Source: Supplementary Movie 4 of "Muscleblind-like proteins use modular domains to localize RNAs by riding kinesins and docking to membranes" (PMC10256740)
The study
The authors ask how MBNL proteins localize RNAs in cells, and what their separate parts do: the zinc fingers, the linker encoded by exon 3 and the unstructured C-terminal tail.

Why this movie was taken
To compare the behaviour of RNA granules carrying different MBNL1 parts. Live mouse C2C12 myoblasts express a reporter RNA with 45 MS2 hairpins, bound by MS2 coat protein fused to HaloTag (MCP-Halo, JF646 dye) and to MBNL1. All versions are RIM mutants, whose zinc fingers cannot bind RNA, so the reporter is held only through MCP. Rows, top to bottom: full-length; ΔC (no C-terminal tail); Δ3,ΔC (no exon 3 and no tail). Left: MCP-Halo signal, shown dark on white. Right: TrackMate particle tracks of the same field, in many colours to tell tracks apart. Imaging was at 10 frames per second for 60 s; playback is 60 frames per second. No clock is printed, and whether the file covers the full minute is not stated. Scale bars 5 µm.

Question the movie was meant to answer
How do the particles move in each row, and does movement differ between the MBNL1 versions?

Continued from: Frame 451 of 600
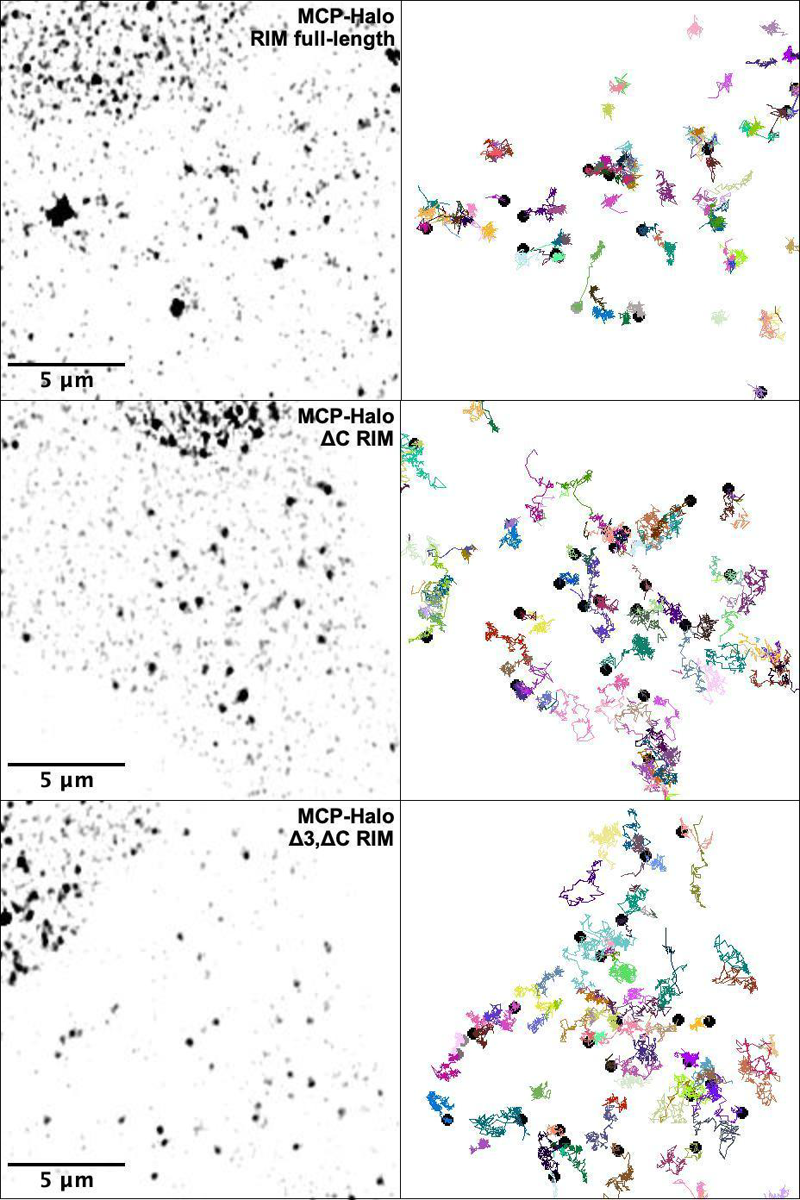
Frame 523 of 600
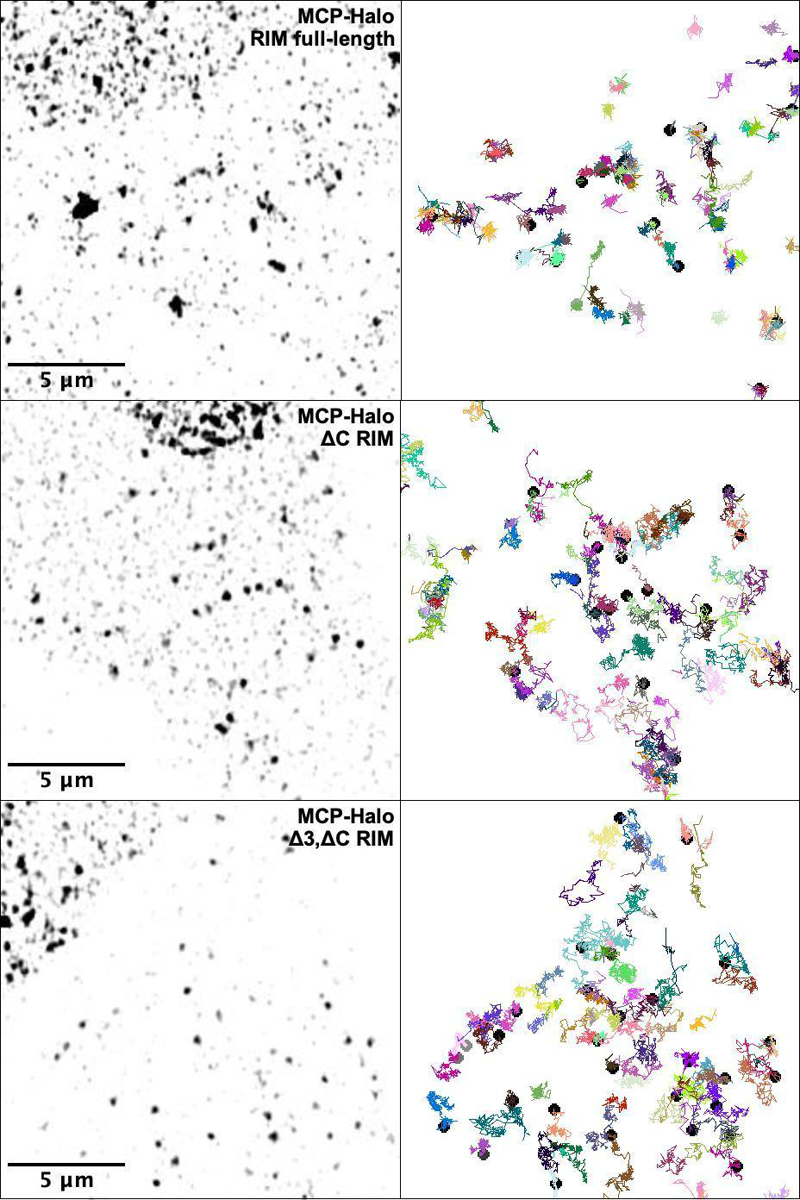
The largest full-length MBNL1 cluster starts creeping again. It barely moves until about 47 s, then advances nearly 1 µm in one direction over 5 s, at about 0.2 µm/s. The two neighbouring large clusters, including the one that ran earlier, end within about 0.3 µm of where they were, so the cell is not drifting. Resumption after a stall fits a tether that slips and catches, but such even motion also suits slow motor pulling against a tether, which I discounted too readily.

The looser full-length group near the field edge repeatedly gathers and loosens at one site, so I was wrong to suggest it had dispersed. Its particles probably share a weak local hold, with some moving in and out of focus.

One ΔC particle makes another short, fast run: near 45 s it covers about 1.5 µm in half a second, nearly straight and away from the nuclear patch, then bends back. It runs as fast as the earlier arc but the opposite way, so either motors of both directions or a few large diffusive steps could explain it. Another ΔC particle drifts nearly 2 µm in about 4 s along a turning path. Without exon 3 as well, several tracks widen into turning paths, one spanning over 2 µm, while one particle stays beside its knot, so both free and held states persist.

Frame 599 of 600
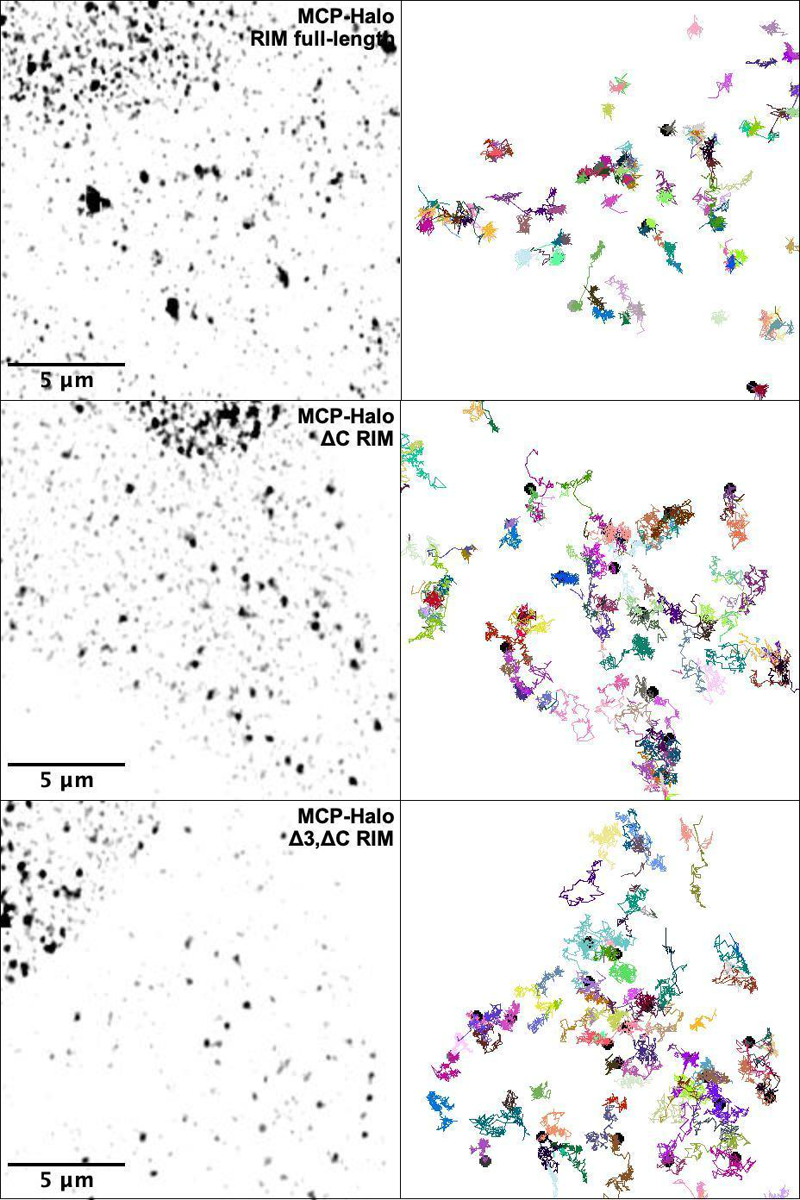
Full-length MBNL1 ends the minute with its large assemblies still held, though each behaves on its own. The largest cluster slows from its creep to about 0.5 µm over this 7.6 s, while a smaller one drifts a similar distance in another direction as its long axis turns. The cluster that ran near 32–35 s shifts only about 0.2 µm, so it has now been held for over 20 s. Separate tethers fit this better than shared flow.

One ΔC particle wavers by about 0.5 µm and returns, as if loosely held, and no new long run is clear. Without exon 3 as well, several turning paths extend while at least one particle stays put.

Overall, full-length particles explore least. Their typical squared displacement levels off near 0.08 µm² by 2 s, whereas both truncated versions reach about 0.2 µm² and keep rising. The gap remains among particles of similar apparent size, so bulk alone does not explain it and the tail probably helps hold RNA. ΔC and Δ3,ΔC spread alike, so a separate contribution from exon 3 is not shown. One field per version still cannot exclude differences in expression level, cell state or loss from focus.

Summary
MCP tethers MBNL1 to the MS2 reporter RNA, so its linker and tail can influence the RNA without zinc-finger binding. Within about 8 s, most full-length particles traced compact knots, while truncated versions more often wandered 1–2 µm along turning paths. Retention was intermittent in all rows. The largest full-length cluster crept at about 12–24 s, stalled, crept again at about 47–52 s, then slowed. By the end it lay only about 1.6 µm from its start, having partly reversed, which favours slipping or local rearrangement over sustained pulling one way. A cluster near the field's edge moved about 1.5 µm at 3–9 s, held for 6 s, then moved another 0.8 µm. A third ran about 2.5 µm at 32–36 s, then stayed nearly fixed for over 20 s. One ΔC particle swept along a roughly 2 µm arc near 32 s, paused, then moved unevenly; another ran about 1.5 µm near 45 s. Without exon 3 and tail, free wandering and tight knots coexisted. Full-length RNA–protein assemblies are therefore probably held by local contacts that can slip, with occasional transport.

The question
Largely, for these fields. Full-length particles mostly jitter in place, with slow creeping and rare runs. ΔC particles mix jitter, wandering, hops and two short fast runs. Δ3,ΔC particles also mix holding with wide, mostly diffusive-looking paths. Over 2 s the typical squared displacement is about 0.08 µm² for full-length, 0.17 for ΔC and 0.20 for Δ3,ΔC; full-length then rises little, to about 0.12 by 5 s, while both truncations reach about 0.35. The difference survives when particles of similar apparent size are compared (about 0.08 against 0.2 µm² at 2 s), so the tail probably helps retain particles beyond making them bigger. ΔC and Δ3,ΔC spread alike, so no exon 3 effect is shown. One field per version, possible expression differences and loss from focus limit this. Tracking is also incomplete: the largest full-length cluster carries no marker in frames 1 and 599, and broken tracks understate excursions.

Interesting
A full-length cluster that normally shifts less than 0.3 µm in 5–10 s elongated, ran and then stopped (about 32–36 s), which its own jitter cannot explain. Motors may occasionally move these assemblies. Small truncated particles also made fast runs, in opposite directions relative to the probable nucleus, but runs this long and straight are no commoner than free diffusion would give. Confidence is high for the cluster's movement, moderate for the ΔC arc and low for motors. Label microtubules, then depolymerize them or inhibit dynein and kinesin.

Large full-length assemblies stay lobed and keep changing outline instead of rounding up. They may be several particles sharing a tether rather than one liquid droplet. Confidence is moderate, since crowded particles are unresolved. Super-resolution imaging, photobleaching and two-colour RNA labelling could distinguish these.

ΔC tracks overlap densely in one place close to a nearly particle-free area, probably the cell margin (frames 201–599). Particles may repeatedly visit a peripheral anchoring site, or a narrow strip of cytoplasm may confine them; rejoined fragments of the same tracks could also mimic this. Confidence is low. Label the membrane, actin and adhesions, and photoconvert particles to follow individual visits.

